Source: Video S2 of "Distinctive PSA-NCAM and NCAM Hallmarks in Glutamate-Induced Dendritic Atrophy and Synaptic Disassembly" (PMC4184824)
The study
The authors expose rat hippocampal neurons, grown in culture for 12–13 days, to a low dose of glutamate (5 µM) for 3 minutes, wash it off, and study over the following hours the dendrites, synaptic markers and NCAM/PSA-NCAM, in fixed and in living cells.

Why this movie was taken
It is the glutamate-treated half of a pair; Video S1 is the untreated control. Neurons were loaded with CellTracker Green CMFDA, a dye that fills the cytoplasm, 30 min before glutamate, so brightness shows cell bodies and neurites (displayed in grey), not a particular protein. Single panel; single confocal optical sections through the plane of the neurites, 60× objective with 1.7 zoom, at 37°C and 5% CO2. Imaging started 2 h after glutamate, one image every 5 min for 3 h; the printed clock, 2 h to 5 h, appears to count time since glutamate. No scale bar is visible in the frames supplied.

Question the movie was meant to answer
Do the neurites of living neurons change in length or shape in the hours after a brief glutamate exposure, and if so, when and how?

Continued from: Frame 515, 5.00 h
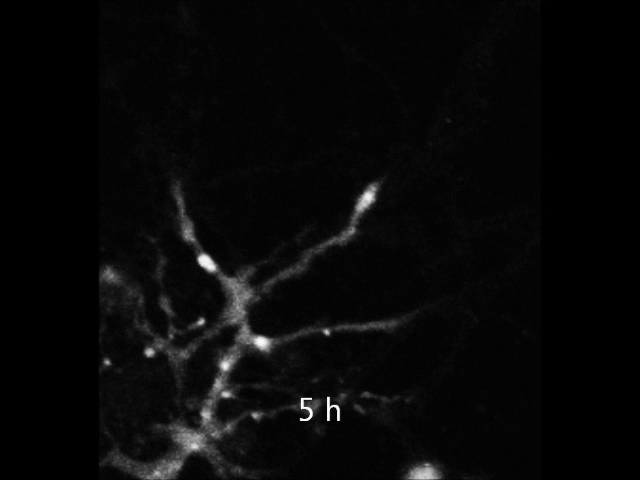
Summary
A dendrite's length and shape depend on microtubules, cortical actin tension and adhesion. Glutamate can disturb all three through calcium entry, so slow remodelling may outlast a 3-minute pulse. At 2 h this neuron had a long, continuous arbor with uneven calibre. By 2.7 h, cytoplasm had gathered into rounder varicosities, and the upper right branch had lost its fine tip and ended bluntly. That branch kept shortening in small steps, about 10% by 2.7 h and 18% by 3.4 h, while its end became a bright swelling trailing a thread. The left branch lost its outermost tenth in the first half hour, held, then lost its thread and side twig between about 3.9 and 4.3 h. The side branch held until about 3.4 h, then faded and drew in from its far end. Small packets moved stepwise through the side branch (mostly before 3.1 h) and, after 4.5 h, down the trunk, probably as motor-driven cargo.

The neuron stayed connected and dye-filled to 5 h, without fragmenting.

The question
Neurites changed in both length and shape. Between 2.00 and 5.00 h, visible reach fell by roughly a quarter in the upper right branch and a third in the left, both measured from the fork, and by a quarter to a third in the side branch, measured from its basal bead. The upper right branch shortened fastest before 3.4 h (2.00, 2.88, 3.40 h), then slowly; most loss in the other two came after 3.4 h (3.58, 4.45, 5.00 h). Shape changed by beading, tip swelling and straightening of the side branch.

In the untreated control of Video S1, measured the same way, the longest branch shortened by only about 5% over the same 3 h, although its shaft dimmed about as much. Dye loss alone therefore does not produce such shortening, and the comparison favours an effect of glutamate. It remains one field each. True retraction is most convincing in the upper right branch, where the dense end itself moved inward; at the other two ends, a tip leaving the single optical plane could add to the apparent loss. The dye leaves the mechanism open.

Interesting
1. The side branch's basal bead, which I called anchored, crept toward the trunk, roughly halving its gap between 2 and 5 h. After 3.4 h the packet farther out moved with it, keeping a nearly constant distance, as the bend between them flattened by 4.45 h. The shaft itself may be sliding under tension after losing an adhesion at the bend. Fairly sure of the shift, unsure of the cause. Labelled microtubules and membrane, with and without myosin II inhibition, could test it.

2. The side-branch packet covered over half its distance to that bead, most of it in one step between 2.53 and 2.70 h, with pauses and small reversals afterwards. Transport may survive in a retracting dendrite. Fairly sure of the net movement, less of its identity, because the displayed images are about ten minutes apart. Faster imaging with mitochondrial or lysosomal markers, plus dynein inhibition, would test it.

3. The upper right branch's end grew brighter as it shortened, while the shaft behind it lost nearly half its brightness. Withdrawing cytoplasm may pile up behind a thin remnant still held by adhesion. This is a guess. Membrane and NCAM labelling, with enzymatic removal of polysialic acid, could show whether adhesion holds the thread.

